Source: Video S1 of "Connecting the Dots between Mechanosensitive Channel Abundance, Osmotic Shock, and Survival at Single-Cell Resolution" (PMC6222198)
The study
The authors use Escherichia coli lacking all seven mechanosensitive channel genes, with one channel, MscL fused to sfGFP, put back in the chromosome. Shine-Dalgarno changes vary its copy number. Channel number is measured in single cells by fluorescence, and the same cells are followed after an osmotic downshock.

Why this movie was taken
It appears to illustrate the time-lapse used to score each cell's fate by hand. Cells stuck to polyethylenimine-coated glass in a flow cell at 30°C are switched from LB Lennox with 500 mM NaCl to LB without added NaCl, then imaged every 60 s. Single panel, greyscale, apparently phase contrast, with bacteria dark on grey at the start; no fluorescence is shown. The printed clock runs from 0 to 174 min, about 1 min per frame. Scale bar 10 µm. The Shine-Dalgarno variant, the shock rate and the exact moment of the shock relative to 0 min are not stated in the available text.

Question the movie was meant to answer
What happens to each individual cell in the hours around and after the hypo-osmotic shock?

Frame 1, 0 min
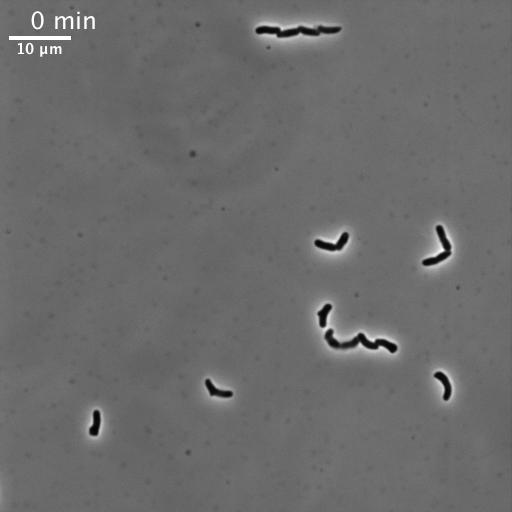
These E. coli cells hold a crowded cytoplasm behind an inner membrane, braced by a peptidoglycan wall and an outer membrane. In 500 mM NaCl they normally accumulate potassium and compatible solutes such as proline and glycine betaine, so water stays in and turgor supports growth. When the salt outside is removed, water enters within seconds and stretches the inner membrane. MscL, a pentamer gated by membrane tension, then opens a pore nearly 3 nm wide and vents small solutes before the envelope tears. Here MscL-sfGFP is the only mechanosensitive channel, so survival should depend on how many copies each cell carries, though this phase image cannot report that number.

At 0 min every cell is uniformly phase-dark, meaning it still holds its dense cytoplasm; no pale ghosts are visible. Several are end-to-end pairs, and two chains of about four suggest recent divisions whose daughters have not separated. Some cells are curved or kinked, and a few carry a small bulge at the bend or pole, perhaps from local wall weakness or uneven attachment to the coated glass. Because the shock's timing is unknown, these could be unshocked cells or cells just shocked. Dark cells are not proven survivors; regrowth will be the test.

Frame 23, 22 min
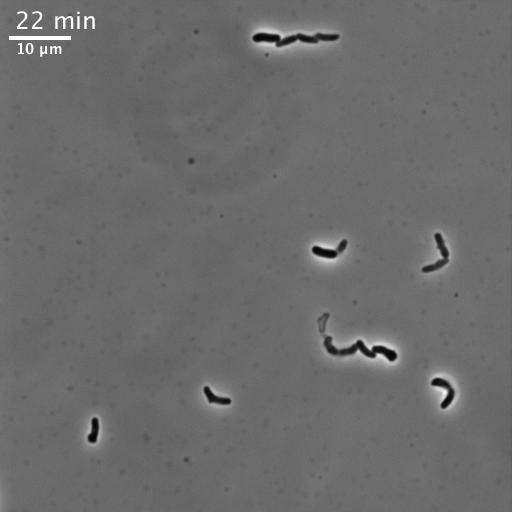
The cells are now splitting into different fates, even between attached sisters. In the middle chain, the end cell beside the separate kinked cell herniates first: a small side bleb appears at about 2 min, is largest at 4–5 min and is gone by 8 min, while the cell pales. Its membrane probably pushed through a weak spot in the wall; such blebs have been proposed as precursors of both leaking and bursting (PMC3869158). The kinked cell stays dense through 14 min, then is a pale, cell-shaped ghost one minute later, so its membrane barrier probably failed abruptly while much of the wall sacculus held. One cell of the V-shaped pair and the shorter member of the central pair, far apart, both drop in contrast between 6 and 7 min, which hints at a shared trigger; several chain members fade gradually. The paling cells measured do not widen, so leakage through a damaged envelope fits better than dilution by swelling.

Meanwhile, the central pair's longer cell and the leftmost cell of the upper chain stay dark and thicken by about 12–14%, the latter also lengthening slightly; the curved cell extends and bends more. These are probably intact and beginning to grow, though swelling could contribute. Sisters may differ in MscL number or wall damage. With shock timing unknown, the lysis at 14–15 min cannot be called immediate or delayed.

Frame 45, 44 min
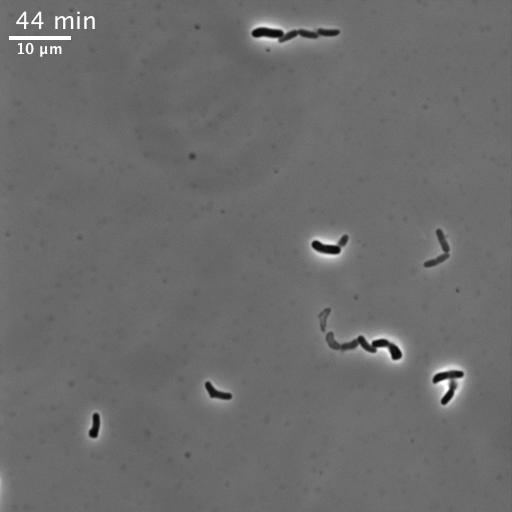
The survivors are now proving themselves by growing and dividing. The curved cell parts at its bend by about 26 min, and its upper daughter then lengthens across the top of its sister into a T, from about 3.2 to 4.9 µm by 44 min. Wall synthesis, septation and turgor must all be working in this lineage. The lower daughter's far end stays sharp, but the half nearest the T's crossbar pales and blurs from about 38–40 min. That half is probably tilting off the glass, perhaps already a separate compartment behind a septum, so this cell's true growth cannot be read. The right-hand end cell of the middle chain bends sharply between 40 and 44 min at what is probably a division site. The dark cells of the upper chain and central pair also keep lengthening, the latter from about 4.0 to 4.7 µm, which swelling alone would hardly sustain this long.

Their pale relatives do not grow. At the middle chain's other end, the cells beside the ghost fade gradually, unlike the ghost's abrupt emptying, probably through slow leakage from a compromised envelope. The V-shaped pair also pales further. The two isolated cells far to the left stay dark but barely change length, so they may be dormant, slowly recovering or dead with contents retained.

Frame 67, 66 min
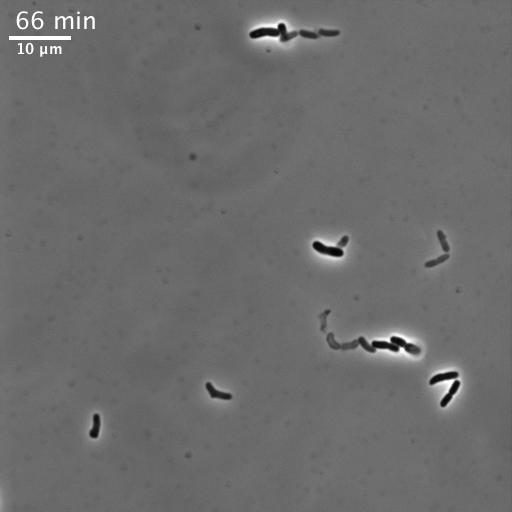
The survivors have gone beyond staying intact and are completing division cycles. In the curved cell's lineage, the lower cell loses its paled inner half between 46 and 47 min, leaving a sharp rod about 2.9 µm long, so it too had divided. The T's crossbar then splits between 49 and 50 min; the freed daughter rests a few micrometres away until 53 min and is gone at 54 min, probably carried off by flow, so a disappearance here is not a death. The crossbar's remaining daughter lengthens from about 3.0 to 4.7 µm, and the lower cell reaches about 4.8 µm and constricts near its middle. The upper chain's dark cell constricts by about 54–56 min, and from 60 min its new daughter swings sideways against a pale relative.

The bend in the middle chain was indeed a division site. The end daughter grows, slides along its sister, then constricts by 62–66 min. Its outer half turns pale but keeps a strong halo, so it may be tilting off the glass, though lysis is possible.

The central pair's dark cell stops lengthening at about 5 µm by 55 min, with a shallow waist but no division. The ghost shrivels and frays, probably as its sacculus collapses. The two isolated cells at far left do not grow and fade slightly, so their viability is still unproven.

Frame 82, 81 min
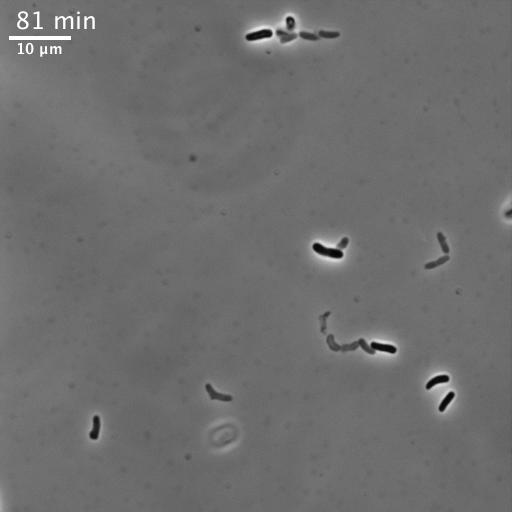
The attached survivors keep growing and dividing, but they now shed daughters into the flow. In the curved cell's lineage, the lower cell divides and has lost its upper daughter by 70 min. The upper cell constricts and loses its outer daughter between 74 and 75 min, 25 min after its last split. The middle chain's dark cell also divides, and its outer daughter is gone by 73 min. The cells left behind then lengthen from about 3 to 4 µm, so turgor and wall synthesis persist. Daughters built largely from new wall may never have bonded to the polyethylenimine, much as newborns elute from immobilized mothers in "baby machine" cultures.

The middle chain's half-pale end pair leaves in two steps, the pale half by 70 min and its dense sister by 71 min, which favours lift-off over lysis, though without proof. The upper chain's dark cell divides by 76 min, and a neighbouring daughter tips nearly on end by 81 min.

The bent isolated cell loses about a sixth of its contrast in one minute, between 71 and 72 min, then keeps fading without growing, so envelope failure followed by slow leakage looks likelier than dormancy. The other isolated cell stays dark and does not grow, and the central pair's dark cell has still not divided.

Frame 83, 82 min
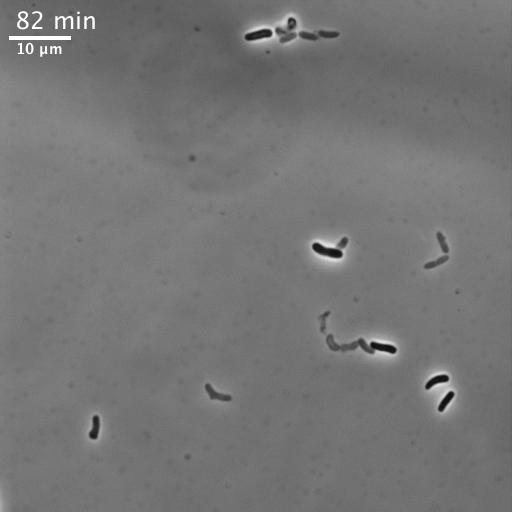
No cell changes fate in this single minute, as expected when *E. coli* growing at 30°C in LB typically needs tens of minutes per division. The survivors nevertheless keep building wall: the curved cell's two remaining descendants, the middle chain's end cell and the upper chain's leftmost cell each lengthen by about 0.1–0.15 µm, in line with a length doubling every 22–29 min, and none divides. The pale cells keep their outlines, and the isolated dark cell keeps the same length. The background shading shifts broadly, so slight contrast differences between these frames should not be read as leakage or recovery.

The one local change is mechanical. The upper chain's upended daughter is still held near its relatives but shifts slightly, and the two pale bodies beneath it now lie more clearly apart. It is probably held at one pole and rocked by flow, nudging its non-growing neighbours. A dark body at the right edge is gone, most likely a drifting or loosely held cell; its loss says nothing about survival.

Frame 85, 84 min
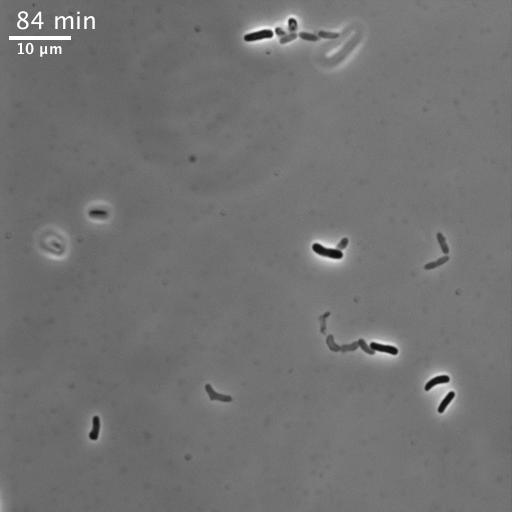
Free-floating bacteria are passing over the attached population, so this interval shows transport through the flow cell rather than a new response to shock. Three bodies absent at 83 min appear at 84 min, two in the empty area far from the attached cells and one elongated body beside the pale end of the upper chain. Every attached cell seen at 82 min is still in place, so none of the three detached from the glass here in this interval. They are probably cells shed upstream, perhaps newborn daughters like those lost earlier. Most have pale centres and rings because they lie above the focal plane, so these cannot be read as lysis; one dark-cored body lies closer to the glass. Their own shock history is unknown.

All four dense survivors lengthen by about 0.2 µm in these two minutes, while the isolated dark cell does not lengthen at all, so growth continues steadily in the dividing lineages only. No attached cell divides or empties, and the central pair's dark cell remains unchanged.

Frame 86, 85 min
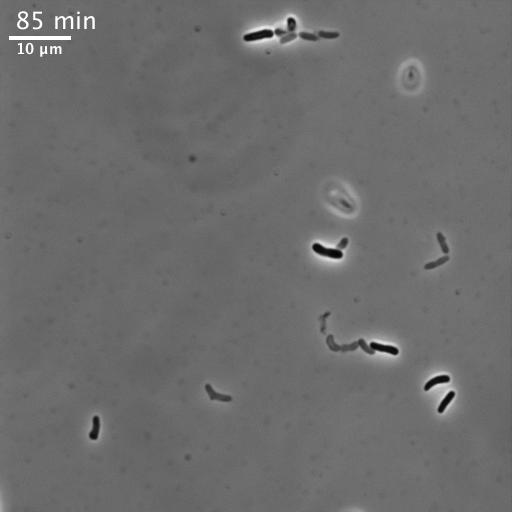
The attached *E. coli* hold their fates this minute, while unattached cells keep passing over them. All three bodies seen at 84 min are gone, and two new ones lie in previously empty areas, one beside the central pair and one nearer the upper chain. Both are defocused above the glass. At one frame per minute, they could be the same cells carried onward or different ones. The dark-cored visitor of 84 min lay closer to the glass, yet it did not stay. The polyethylenimine may now be masked by medium components, which would also help explain why newborn daughters fail to stick.

The pale cell at the upper chain's end looks darker now, but the overlying body has just left, so this is not recovery. The upended daughter shifts only slightly. The dense survivors each lengthen by roughly 0.1 µm, the steady pace of the previous minutes; the central pair's dark cell and the isolated dark cell remain undivided.

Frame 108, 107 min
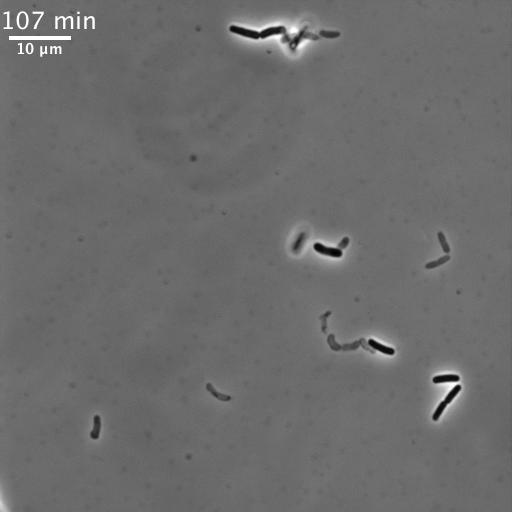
The dense survivors are completing another division cycle, while damaged cells are still losing contents long after the first fates appeared. The middle chain's end cell constricts by 92 min and its outer daughter is gone by 96 min, 23 min after the previous loss. The curved lineage's upper cell splits too, but between 99 and 100 min it loses its older curved half, stuck there from the start, while the other half stays; so old wall does not guarantee a lasting hold. Both cells left behind lengthen again, and the lower cell is constricting by 107 min. The upper chain's leftmost cell reaches about 9 µm and divides, its two halves bending at the junction. The upended daughter merges into a defocused tangle, so its fate is unclear.

The isolated dark cell, which has been fading slowly, now fades fastest, losing about a third of its remaining contrast between 95 and 110 min without growing. Retained contents therefore did not mean recovery. Its bent counterpart thins. The pale cell beside the middle chain's survivor becomes ghost-like between 101 and 104 min, most of the change falling in the last minute, probably as its weakened envelope finally fails. The central pair's dark cell remains undivided and begins to shorten slightly.

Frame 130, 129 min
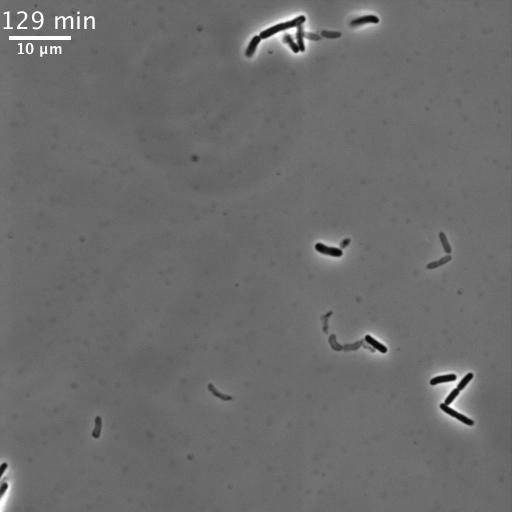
The surviving lineages keep cycling, so recovery is now inherited growth rather than mere integrity. The middle chain's end cell lengthens to about 7.5 µm, constricts by 118 min and loses its outer daughter between 127 and 128 min, 32 min after the last loss. The curved lineage's upper cell constricts by 118 min and loses its outer daughter between 123 and 124 min. Its lower cell instead keeps both daughters: they hinge at the new poles, the outer one lengthens to about 6 µm, and the other is constricting by 129 min.

The upper chain's leftmost cell also divides and loses its outer half by 125 min. The defocused tangle resolves into two dense, short cells, so at least part of it was intact. A dense body settles beside that chain's pale end from 118–119 min and remains, so the glass has not lost all its hold. Dense rods also push in at the far left edge from about 119 min, so another group, probably growing, lies just outside the view.

The central pair's dark cell is still undivided and has shortened from about 4.8 to 4.4 µm since 82 min, suggesting late loss of turgor or volume rather than simple arrest. Its partner shrinks and becomes patchy, and no pale cell resumes growth.

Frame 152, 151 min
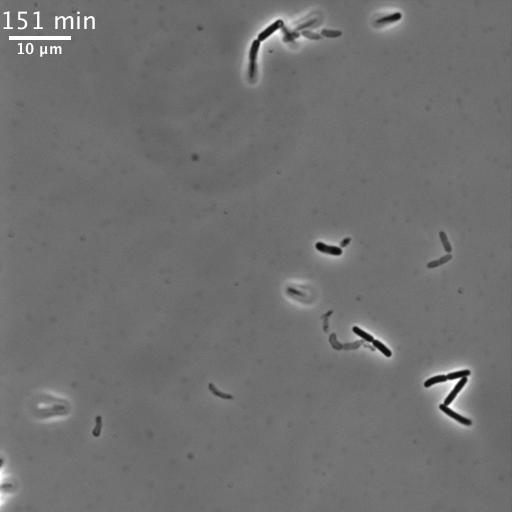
The survivors complete another cycle, now shedding daughters about every 24–32 min in the best-followed lineages, a pace that implies restored turgor, wall synthesis and septation. The middle chain's end cell lengthens from about 4.0 to 7 µm, constricts by 145 min and is nearly split at 151 min, both halves still attached. In the curved lineage, the constricting cell loses its outer half between 131 and 132 min, and the long lowest cell divides and sheds a daughter by 137 min. The cells left behind regrow, while the upper cell elongates and constricts.

The upper chain's long cell sheds an outer half twice, by 136 min and again by 151 min, regrowing in between; the cell at the chain's free end elongates and lifts out of focus. The settled newcomer grows, constricts and loses half between 145 and 146 min. It keeps swinging about, so it is probably tethered at a pole, a weak hold. Dense rods keep growing in and out of view at the left edge.

The central pair's dark cell has shortened to about 4.2 µm and looks paler at its middle, still undivided, and no pale cell regrows: retained contents and proliferation are still separate outcomes.

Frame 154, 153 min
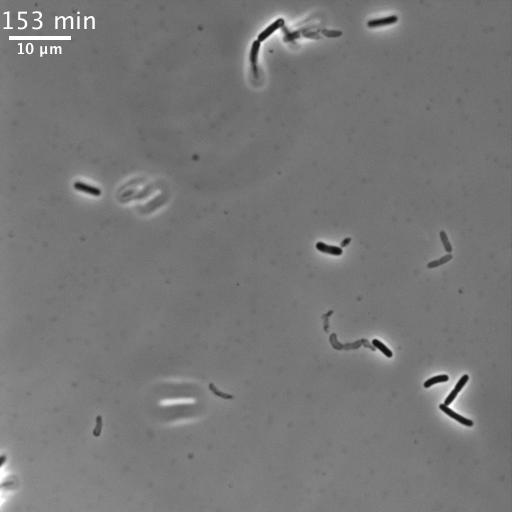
Two surviving lineages finish a division cycle and release a daughter in the same minute. Between 152 and 153 min the middle chain's end cell loses its freshly split, hinging sister, while the half joined to the pale chain stays. The curved lineage's upper cell, already deeply constricted at 151 min, loses its outer half. Both last shed a daughter at 124–128 min, so their cycles are about 25–29 min. Septation had probably finished or nearly so, leaving little but flow drag to part the sisters; losing both at once could reflect a flow pulse, though chance is possible.

Several free bacteria also appear at 153 min. One is dense and nearly in focus, so close to the glass, but whether it will stick is unknown. These could include shed daughters, but one-minute sampling cannot trace them. The settled newcomer swings flat into focus, supporting a single-pole tether, while the upper chain's free end lifts further. The central pair's dark cell stays undivided, and the pale cells do not grow.

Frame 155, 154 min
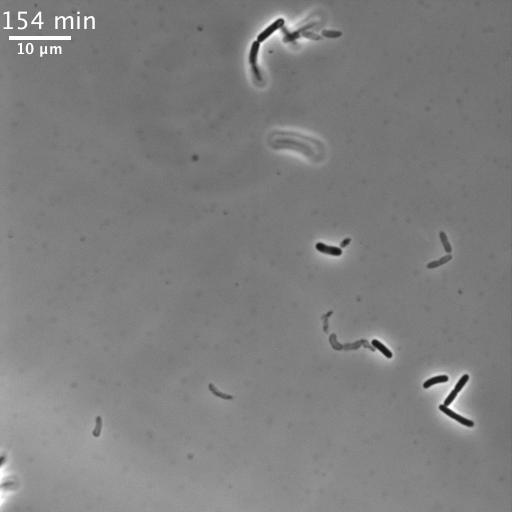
The attached *E. coli* keep their fates this minute, and the main change is another loss to flow. The settled newcomer beside the upper chain's pale end, in place since about 118 min and flat against the glass only a minute ago, is gone. It had grown and divided there, so its departure is probably release of a weak, single-pole tether rather than death, and lying flat did not mean it had bonded along its length.

The dense free cell that looked close to the glass at 153 min has also left, as have the other drifters. One long, curved, defocused cell now passes below the upper chain. It looks too long to be the newcomer, though defocus blurs its length.

The upper chain's free end comes back toward focus, so its lift was reversible rocking, not the start of detachment. The two cells that shed a daughter a minute ago each gain just under 0.1 µm, so their next cycle has already begun. The central pair's dark cell is undivided, and the pale cells are unchanged.

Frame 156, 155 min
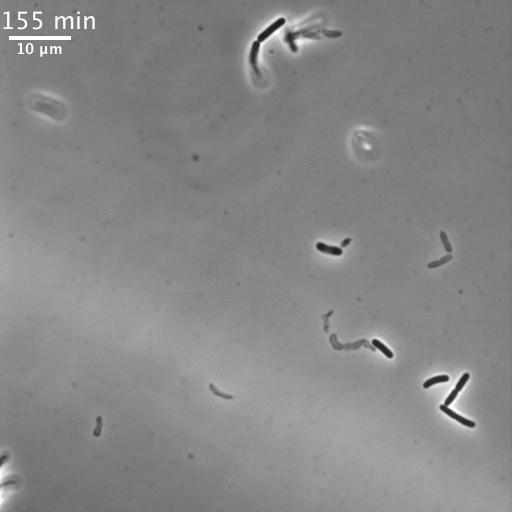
The attached *E. coli* keep their fates this minute; what changes is how the loosely held cells sit in the flow. In the upper chain, the outer half of the free-end cell pales and blurs again, so it has rocked back off the glass after settling at 154 min, which supports a hold at its inner end only. In the tangle beside it, a dense short body that was nearly end-on now projects downward as a rod. It is probably a daughter pivoting about one pole, though a newly snagged drifter is possible.

The long drifter has gone and two defocused bodies lie elsewhere, probably free cells being carried past.

In the curved lineage, the cell hinged to the lowest one shows a slightly clearer waist, consistent with continuing septation, and the lowest cell may be 0.2–0.3 µm longer, near the measurement limit. The central pair's dark cell is still undivided. The isolated cells have not grown, and shifting background shading prevents reading their contrast as leakage or recovery.

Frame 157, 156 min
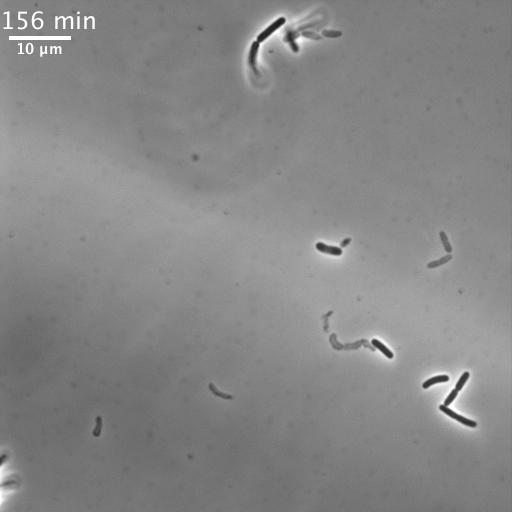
The attached *E. coli* hold their fates this minute, and no cell divides, empties or leaves the glass. In the curved lineage, the cell hinged to the lowest one shows a sharper waist, now for a second minute, so its septum is probably still closing. Its two halves stay in line, so separation is not yet shown. The lowest cell may be slightly longer, again near the measurement limit.

In the upper chain's tangle, the dense rod that swung into view at 155 min keeps almost the same pose, so it is held there, at least briefly, rather than drifting through. The pale bodies beside it resolve more clearly as separate cells, probably a small tilt or focus change, not recovery. The free-end cell's outer half is still lifted.

Both defocused bodies are gone without any cell settling, as expected for free cells in flow. The central pair's dark cell remains undivided, and the isolated cells do not grow.

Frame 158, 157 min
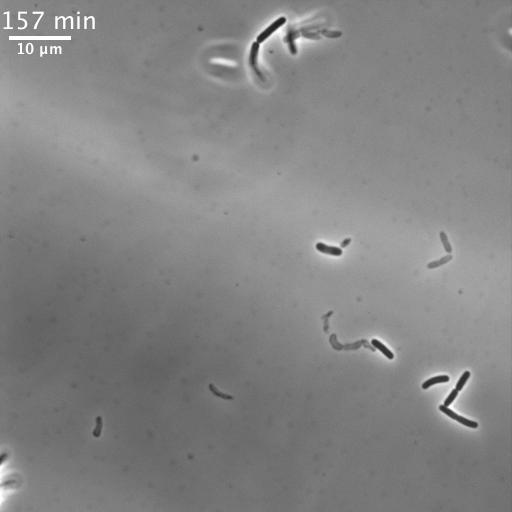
The attached *E. coli* again hold their fates: none visibly divides, empties or leaves the glass this minute. In the curved lineage, the cell hinged to the lowest one keeps its sharp waist for a third minute. Its halves still lie nearly in line, so septum closure is probably continuing, but separation is not yet shown. The lowest cell now shows a faint waist of its own near mid-length, probably an early division site, though changing background brightness makes it tentative.

Flow still moves whatever is loosely held. The upper chain's free-end cell shows a longer dense stretch, so its lifted outer half has probably dipped back toward the glass, another reversible rock about its inner end. In the tangle, the dense rod swings only slightly, which strengthens the case that it is tethered. Its pale neighbours blur together again, confirming that their clearer outlines at 156 min were not recovery.

A bright, defocused body beside that chain, and another entering at the edge, are probably free cells passing above the glass. The central pair's dark cell remains undivided, and the pale cells do not grow.

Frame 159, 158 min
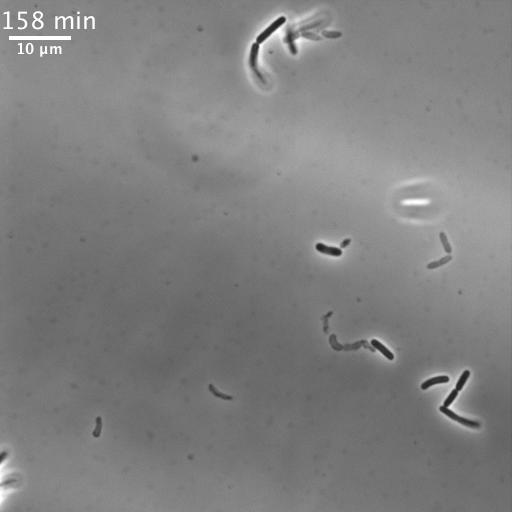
The attached *E. coli* keep their fates for another minute, with no visible division, emptying or loss. In the curved lineage, the lowest cell's outer end reaches slightly farther but looks paler and softer. It has probably begun to tip off the glass, so its apparent extra length cannot be read purely as growth. If so, it is held mainly near its inner end, like the upper chain's free-end cell, whose outer half is still lifted. The waisted cell hinged to it stays constricted with its halves nearly in line, so separation is still not shown. The middle chain's dense end cell lengthens by no more than the measurement limit.

The defocused body beside the upper chain is gone, and a similar bright rod lies above the V-shaped pair. It is probably a free cell above the focal plane, either the same one carried onward or another; its brightness does not mean lysis. The central pair's dark cell remains undivided, and the pale cells do not grow.

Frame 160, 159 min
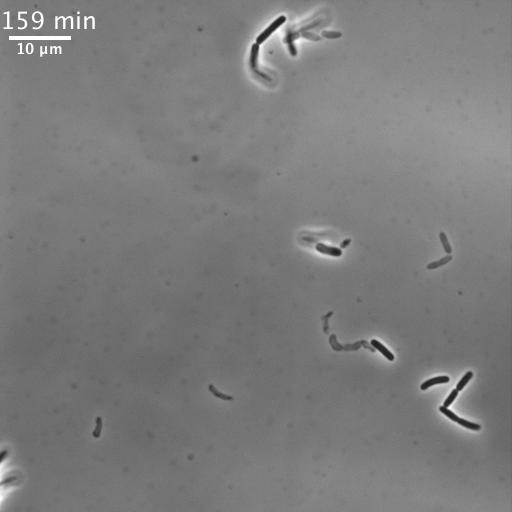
Three surviving *E. coli* now flex at what are probably division sites, while no attached cell visibly empties or leaves. In the curved lineage, the outer half of the waisted cell pivots by a few degrees while its inner half stays put. The septum has probably narrowed to a flexible joint, but the halves still touch. The lowest cell's outer end is dense and sharp again, so the tipping at 158 min was brief. The faint waist near its middle, first seen at 157 min, is still there and the cell now bends slightly at it, which supports an early division site.

The upper chain's free-end cell now kinks near mid-length as its lifted outer half swings sideways. This suggests that half is a daughter hinging on a closing septum, rather than one stiff cell rocking about its inner end, as I implied earlier.

The bright rod is gone, and a defocused body overlaps one end of the central pair's dark cell. That end's paler look is probably optical, not leakage, and the newcomer has not been shown to attach.

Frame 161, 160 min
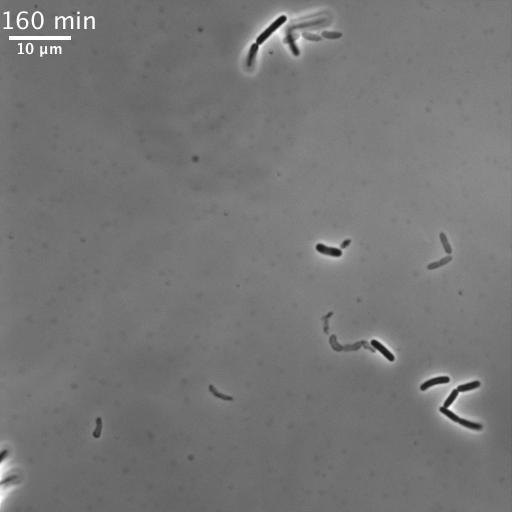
Two surviving lineages move further through daughter separation. In the upper chain, the outer half of the free-end cell is gone one minute after kinking at mid-length, leaving a dense inner half about 4 µm long. This supports the closing-septum hinge: flow probably carried off a finished daughter, since it showed no sign of emptying in place. The remaining half has swung slightly, and its free end looks soft, so it is probably tilting off the glass, still held where it meets its neighbour.

In the curved lineage, the waisted cell's outer half pivots a further 35° or so, against only a few degrees the minute before. Its inner half barely moves. The junction is now a loose joint, so cytokinesis is probably nearly complete, with remaining wall or envelope material holding the sisters. The lowest cell's mid-length bend persists, perhaps an early division site.

The body over the central pair has left and that dark cell's end is dense again, confirming an optical effect. It remains undivided, and no pale cell grows.

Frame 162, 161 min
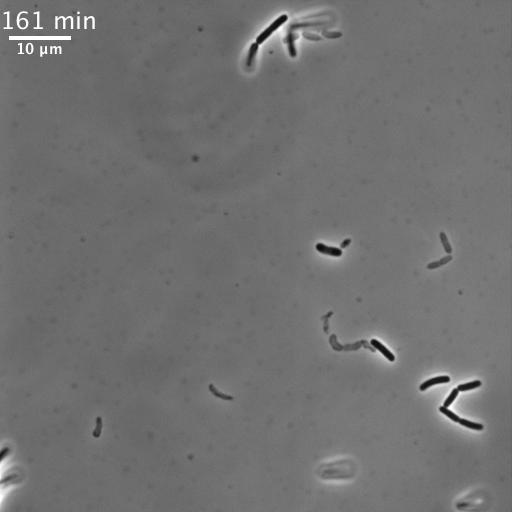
The lowest cell of the curved lineage is now probably dividing. The mid-length bend noted at 159–160 min has become a sharper notch between two dense halves, which supports a septum beginning to pinch the envelope inward. Its outer half also lies flatter and sharper against the glass, so better focus may exaggerate the change. This cell last shed a daughter by 137 min, so a new septum about 24 min later fits the pace of the other survivors. In the waisted cell next to it, the outer daughter keeps its swung pose and still touches its sister, so the remaining link has held against flow for another minute.

The dense rod in the upper chain's tangle swings by about 10° around its upper end, as expected of a pole-tethered cell. Two defocused bodies appear below the curved lineage, probably free cells passing above the glass. No attached cell empties or leaves; the central pair's dark cell remains undivided, and the pale cells do not grow.

